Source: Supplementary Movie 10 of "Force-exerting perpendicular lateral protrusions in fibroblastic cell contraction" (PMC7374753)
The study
The authors culture cells on suspended, fibronectin-coated polystyrene nanofibers (about 250 nm in diameter, generally 8-10 µm apart), used as a model of aligned extracellular matrix, and film how the cells behave at their sides, towards neighboring fibers.

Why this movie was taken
It is a close-up, high-magnification view for the basic description of activity at the side of a cell on aligned fibers. Single panel, live transmitted-light (phase) imaging in grey, with no fluorescent marker; no drug or genetic treatment is mentioned. The cell type is not stated for this movie; the methods describe human mesenchymal stem cells, which is likely. The printed label "Twine-bridge" is the authors' term for a structure of interest. The methods give 1 s intervals for 40x/63x movies. The printed clock runs from 00.00 to 05:00, most likely minutes:seconds, although the supplement calls it seconds:thousandths. Scale bar 10 µm.

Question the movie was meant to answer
What, if anything, changes in the gap between the cell and the neighboring fiber over time, where, and in what order?

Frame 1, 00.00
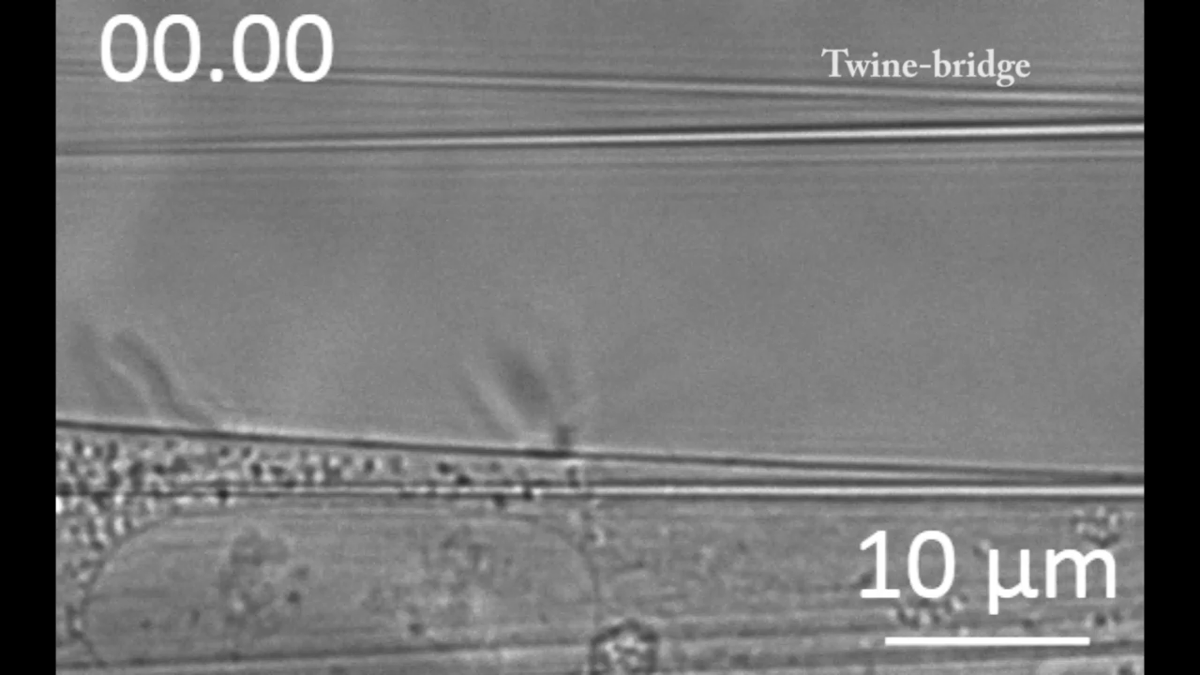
A single adherent cell, probably a human mesenchymal stem cell, is stretched along fibronectin-coated nanofibers that stand in for aligned extracellular matrix. On such fibers, integrins engage the fibronectin and link it to actin, so adhesion and contractile tension become concentrated along the fiber axis. The cell's flank has no surface to crawl on; to reach the next fiber it must push membrane out into open fluid, generally by actin polymerization, and hold it there without support. The movie asks whether such side protrusions extend, meet the neighboring fiber or each other, and in what order.

At the start the cell is spread and elongated: a large oval nucleus, about 25 µm long with darker patches that are probably nucleoli, lies beside granule-rich cytoplasm, likely vesicles and mitochondria. The cytoplasm ends at a taut, nearly straight border, which could be a tensed cell edge or a fiber that it lines. The flank is already active at two sites, both alongside the nucleus and about 20 µm apart: near one end of the nucleus a thin, bent protrusion reaches a few micrometers outward, and near the other end a short, blurred tuft rises from a dark base, probably tilting out of the focal plane. Neither visibly reaches the neighboring fiber, roughly 14-17 µm away, so despite the printed label no bridge is evident yet.

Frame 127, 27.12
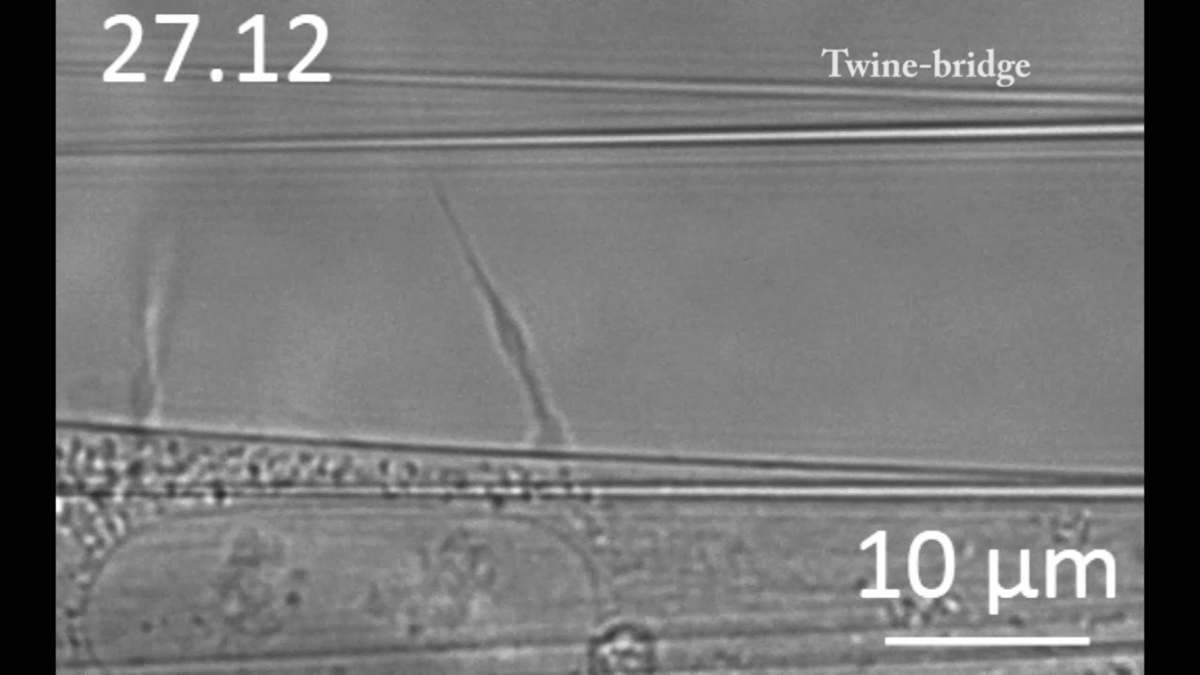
The cell has turned two loose side protrusions into long, nearly straight ones that probe toward the neighboring fiber. The blurred tuft first dips toward the flank, then swings outward, and between clock 13.70 and 17.84 comes into focus as a tapered process. Until about 22.98 this shaft is bowed by some 0.6-0.8 µm; at 24.01 its outer part looks doubled, with one image running into the fringes beside the fiber, and by 25.05 the bow has gone. A tip that catches the fiber would straighten a flexible shaft this abruptly, though swinging through focus could do the same. It now spans about 14 µm, with its visible tip 1-2 µm short of the fiber, so contact is not shown. Its companion, the bent protrusion, straightens and swings upright too, reaching about 9 µm, but remains blurred.

Readings such as 13.70 and 17.84 rule out minutes:seconds here; as decimal seconds, the sudden lengthening is too fast for actin polymerization alone, so the protrusion probably pivoted into the focal plane while growing. Actin bundles likely stiffen both processes. The longer one's forked base and mid-shaft swelling could be membrane gathering, or strands winding together. The cell body barely changes, so the activity is local to the flank.

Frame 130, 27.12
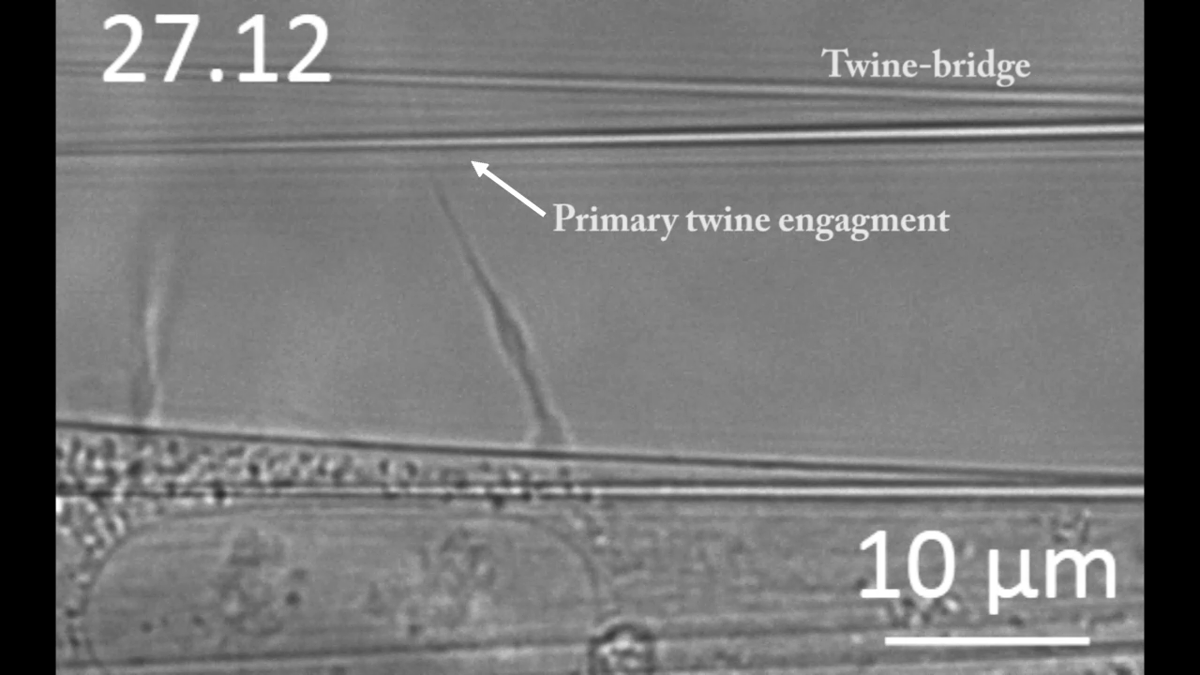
The cell has not visibly changed: the clock still reads 27.12 and both side protrusions keep the same shape, so this is a held image, with a label added that gives the authors' reading. They mark this as "primary twine engagement", meaning that the longer protrusion, their "twine", has caught the neighboring fiber.

The visible shaft still fades 1-2 µm short of the fiber, so the contact itself is not resolved. The last stretch may be too thin, slightly out of focus or lost in the fringes beside the fiber. The protrusion's straightness fits a tethered, tensed strand, but a stiff actin core could produce it too.

If the tip has attached, integrins there are probably binding the fiber's fibronectin and coupling it to actin, letting the cell pull against a fixed point. A tip that then stays put while the shaft tightens or the base widens would support this; continued swinging would argue against it.

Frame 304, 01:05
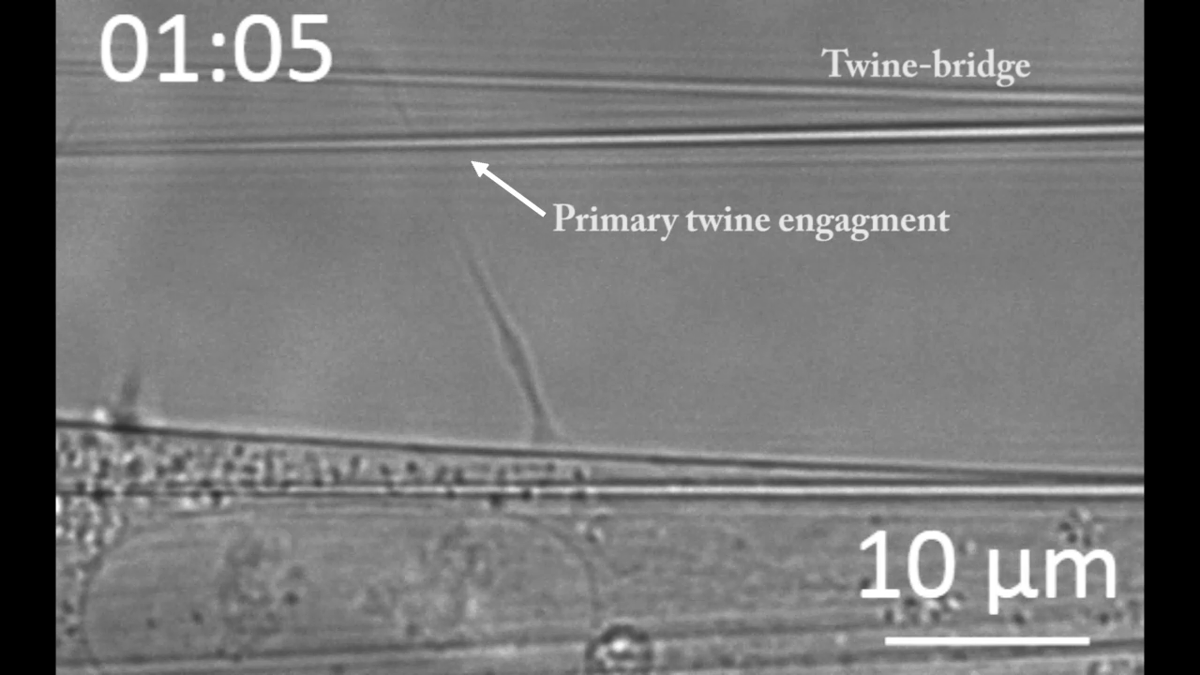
The cell's two side protrusions now behave differently, as expected if only one is held at the neighboring fiber. The longer one keeps its angle, and its base moves less than 0.5 µm. From about 30 s a very thin thread appears beyond the fiber, at the point where its shaft is aimed; by about 41 s the thread can be followed for 5 µm, past a second fiber lying farther out. The protrusion therefore probably crosses the fiber and overshoots it. The thread stands almost perpendicular to the fiber until about 52 s, then its outer end leans over while the shaft holds its course, so the fiber may act as a pivot and anchor. This favors engagement, although the crossing itself is not resolved, the shaft's outer end fades 2-4 µm short of the fiber, and the base does not widen. The mid-shaft swelling thins slightly, perhaps as membrane spreads along the strand.

The companion protrusion folds down against the flank by about 47 s, extends outward again by 58 s, then looks like a stub at 01:05, through retraction or tilting out of focus. Without an anchor, it probably keeps probing through actin turnover and bending.

The clock runs in decimal seconds up to a minute and in minutes:seconds from there on.

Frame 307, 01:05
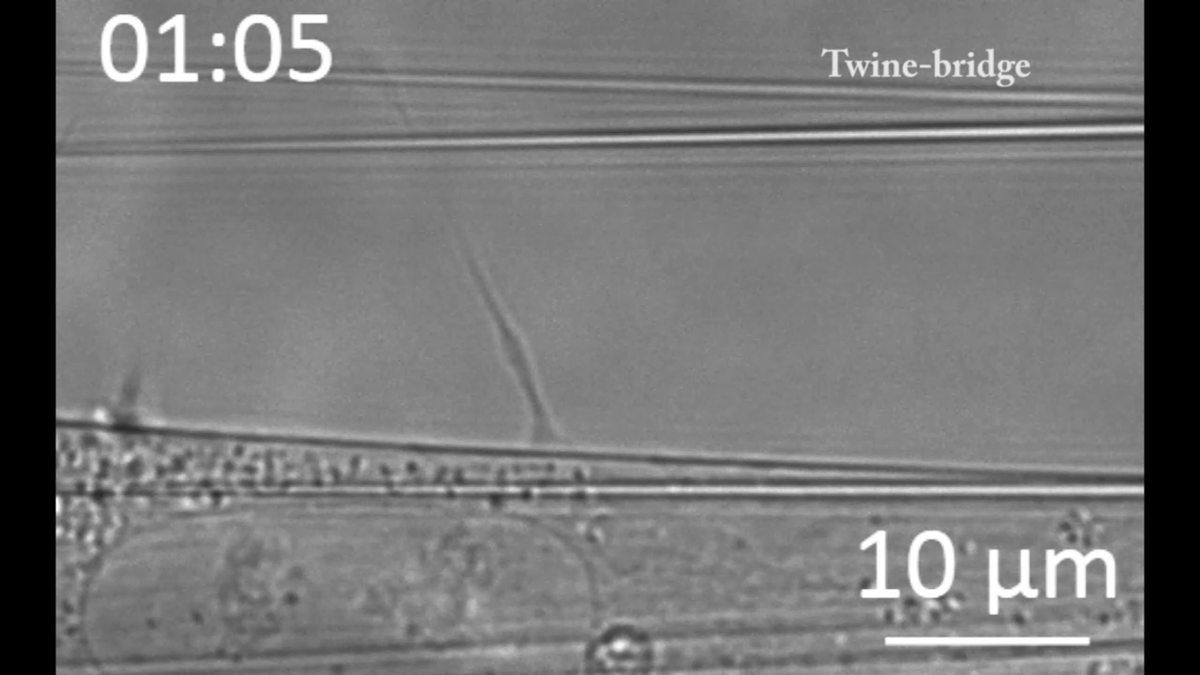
The cell has not visibly changed: the clock still reads 01:05, both side protrusions keep their shape, and only the authors' engagement label has gone. This is the same moment held, so the unchanged shaft adds no new evidence that the tip is anchored.

The still view does help with the flank. A bright line with dark borders, looking like the neighboring fiber, runs beneath the granular cytoplasm, while the dark border from which the long protrusion rises lies a few micrometers outside it and converges with it away from the nucleus. That border is therefore more likely the cell's own tensed edge, probably supported by cortical actin, although a second, converging fiber cannot be excluded. If so, the protrusion springs from membrane already stretched past the fiber, and any pull along it would load that edge. The edge shows no outward peak at the protrusion's base, so no strong pull is evident yet.

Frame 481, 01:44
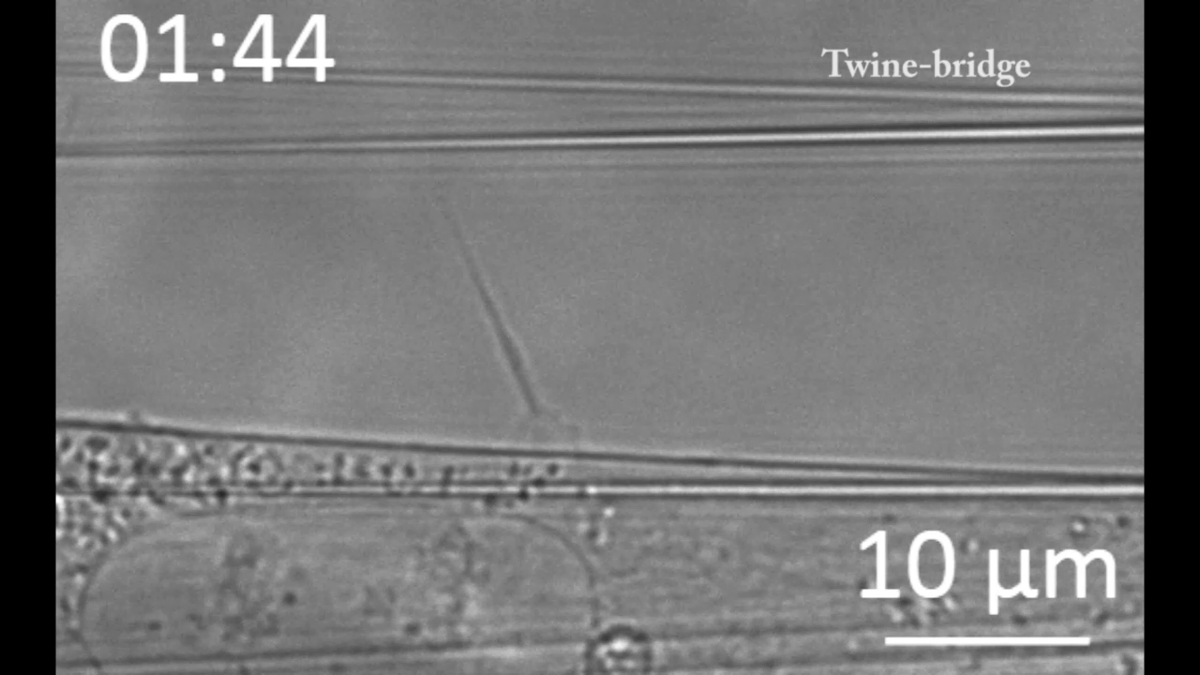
The cell is now building a base under its longer protrusion while the companion protrusion shrinks. Between about 01:31 and 01:44 a faint, thin sheet, about 2 µm high, spreads at the root of the long strand, which now rises from it rather than directly from the dark border. It appears first, and reaches farther, on the side facing away from the companion. Actin polymerization probably pushes membrane out along the strand. The shaft loses its mid-shaft swelling and straightens, consistent with tension or with membrane redistributing toward the base.

The thread beyond the fiber folds down toward it by 01:24–01:31, then is no longer visible; it may have lain along the fiber, retracted or left focus. Together with the steady shaft, this favors attachment, though contact remains unresolved.

The companion bends, briefly looks forked, and shrinks to a nub by 01:36, probably withdrawn without a hold. Because the dark border stays straight beneath the new sheet, my reading of it as the cell's free edge is weaker; a lined fiber fits too.

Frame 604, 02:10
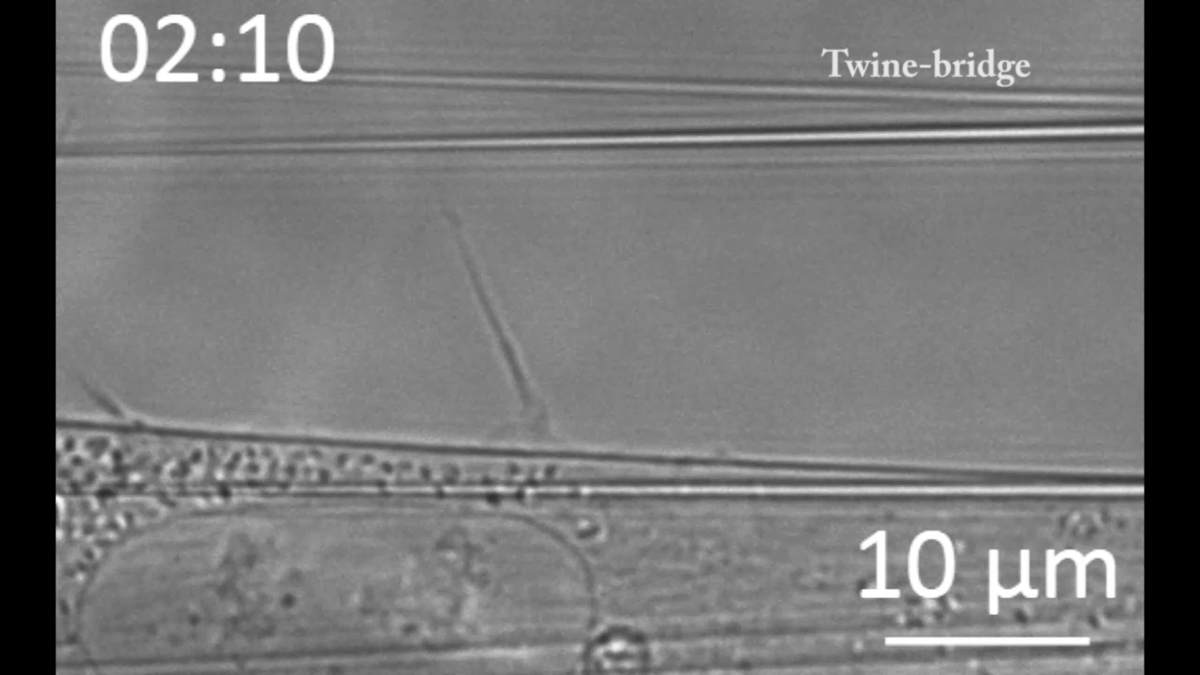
The cell moves the sheet at the root of its longer protrusion to the opposite side. The part facing away from the companion protrusion pulls back by about 1 µm between 01:51 and 02:05, leaving a short, dark stem, and from about 02:07 a faint new margin creeps along the flank on the side facing the companion, about 2.5 µm from the shaft's foot by 02:10. The first foot probably lost its actin support or folded against the strand while new protrusion started on the other side.

The shaft keeps its angle. From about 01:56 it carries a small knob about 3 µm short of the fiber, which stays in place, with at most a faint trace beyond it. Because the visible end of this thin shaft has varied with focus throughout, the knob says little about whether the tip is anchored. No bridge is established yet.

The companion site is probing again: a hair-thin strand rises from the nub by 01:52 and reaches at least 7 µm by 01:57, where it runs out of view, then becomes darker and shorter, leaving about 3 µm at 02:10. Regrowth at this speed would be fast for actin polymerization alone, so swinging through the focal plane probably contributes; the later thickening could be retraction, bundling or tilt.

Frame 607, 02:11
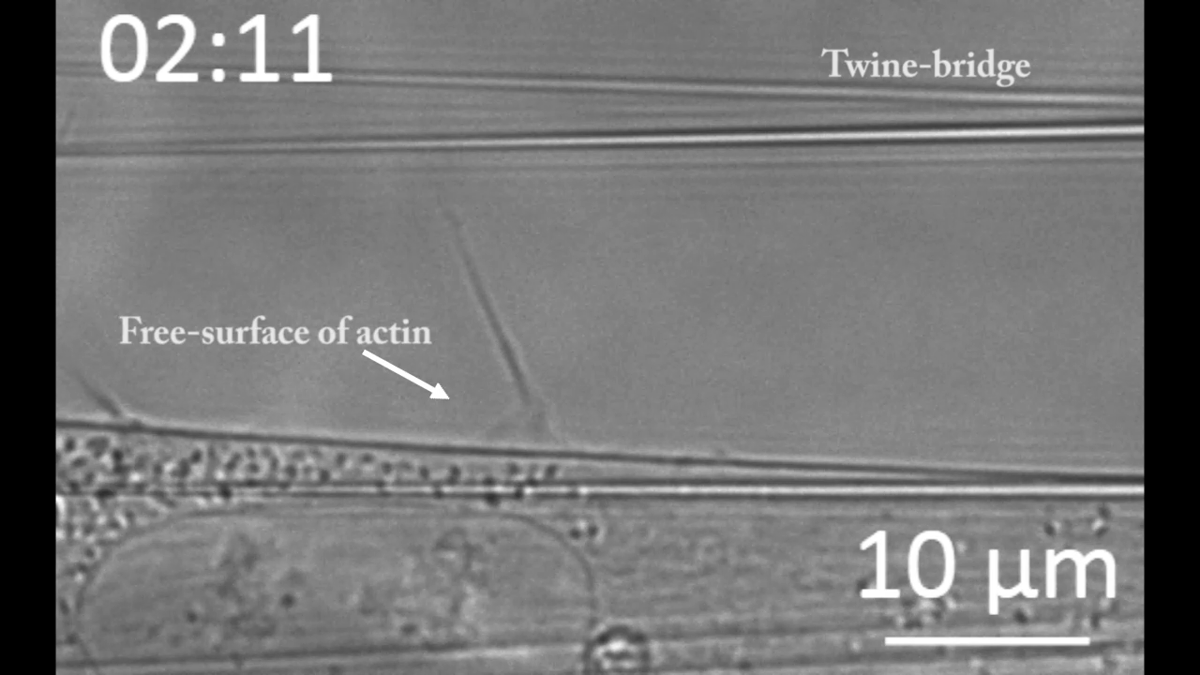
The cell has a thin, roughly triangular web at the root of its longer protrusion, about 3 µm wide and 2 µm high, on the side facing the companion protrusion. Its sloping margin runs from the shaft down to the flank and continues the faint margin that began to creep outward about four seconds ago, so this is probably real spreading rather than a sheet suddenly tilting into focus.

The authors' new label, "free-surface of actin", marks this area. Their reading fits an actin-supported sheet spreading from the flank along the strand, with an unsupported edge shaped by membrane tension and actin pushing outward. No actin marker is present, so its content is inferred.

The shaft keeps its angle and its faint end still stops short of the fiber, while the companion is unchanged. A bridge is still not shown; the web rising along the shaft would support one forming.

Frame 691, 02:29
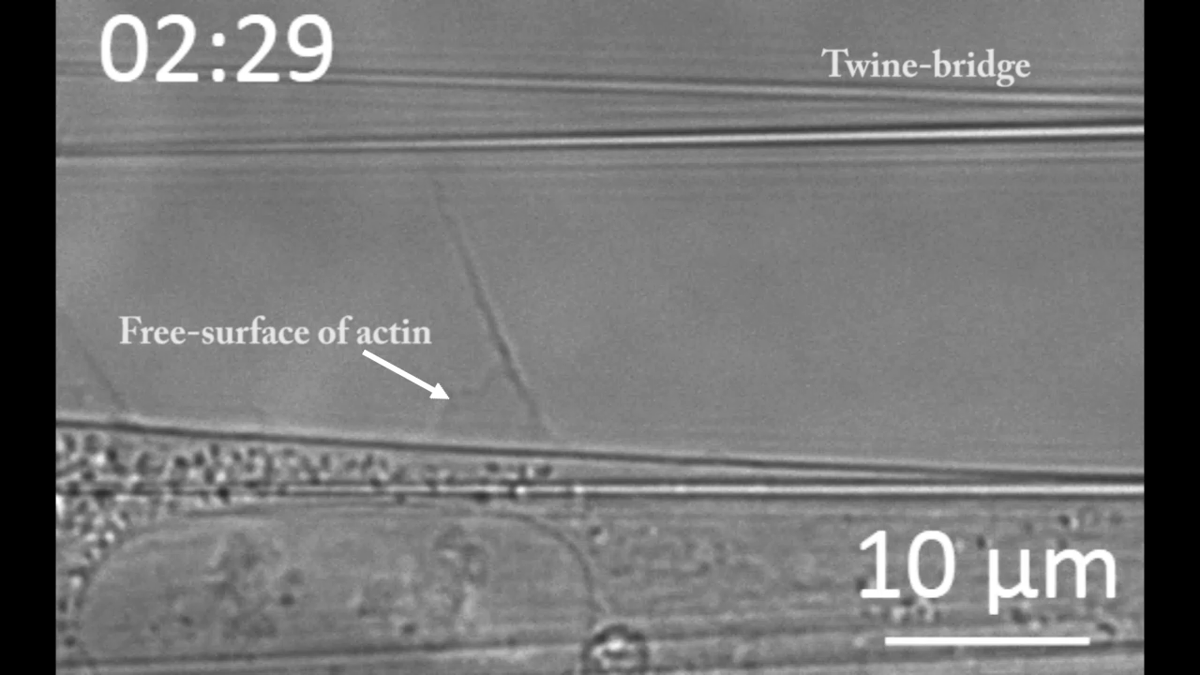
The cell is widening and raising the sheet at the root of its longer protrusion, almost only on the side facing the companion protrusion. From about 02:12 the sheet's margin moves steadily along the flank, taking its base from about 3 to 5 µm by 02:29, while the point where it meets the shaft climbs from about 2.5 to 4 µm above the flank. This continuous, one-sided advance fits real spreading. Branched actin probably pushes the membrane into the acute corner between strand and flank; the outer edge is uneven rather than drawn smoothly inward, which fits pushing more than tension alone, though some unfolding of stored membrane may contribute.

The shaft keeps its angle and now runs visibly to the flank, and its faint end is again within about 2 µm of the fiber. Anchoring remains plausible, but contact is unresolved and no bridge exists. The stubby companion becomes a longer, thinner strand, resuming its probing.

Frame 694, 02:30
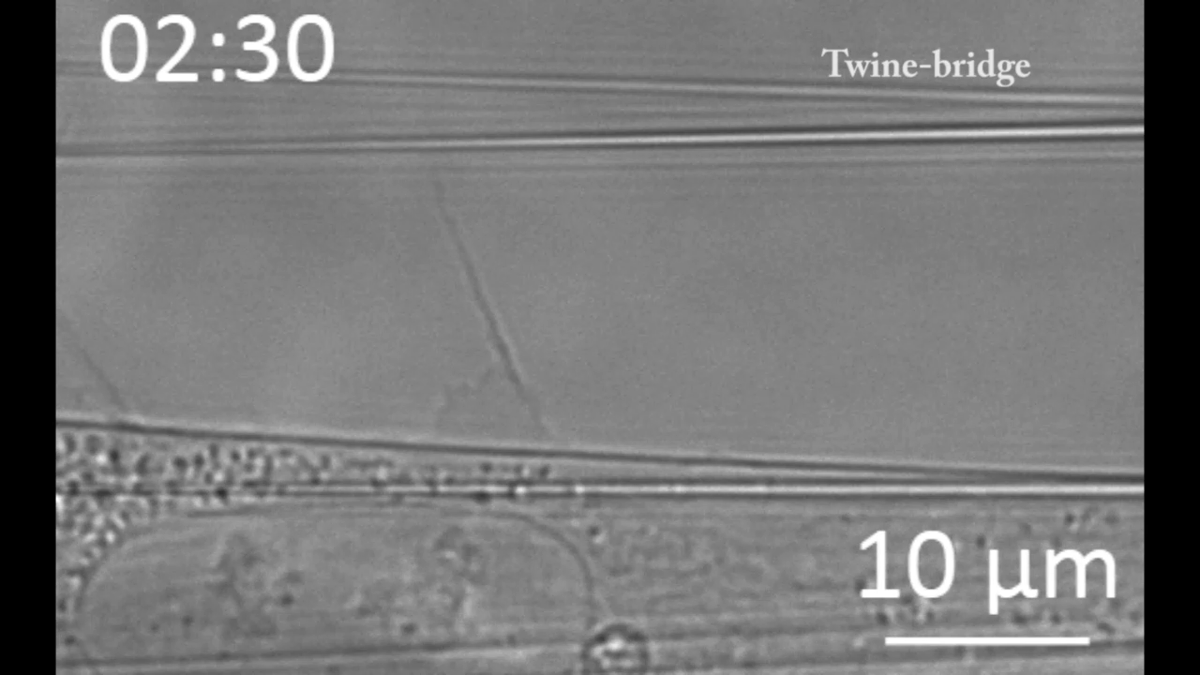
The cell has barely changed in this one second: both side protrusions keep their positions and the longer shaft holds its angle. With the authors' label and arrow gone, the sheet at the root of that shaft can be seen whole. It still fills the corner between strand and flank on the side facing the companion, about 5 µm wide at its base, and it meets the shaft roughly 4 µm above the flank.

Its free margin steps up toward the strand. An irregular edge suggests actin pushing at several points rather than a membrane pulled into one smooth, tension-dominated curve, though small folds in a thin sheet could look the same. The companion strand looks slightly sharper, but one second cannot separate growth from focus. The shaft's end still fades before the fiber, and the sheet covers only a small part of the gap, so no bridge is shown yet.

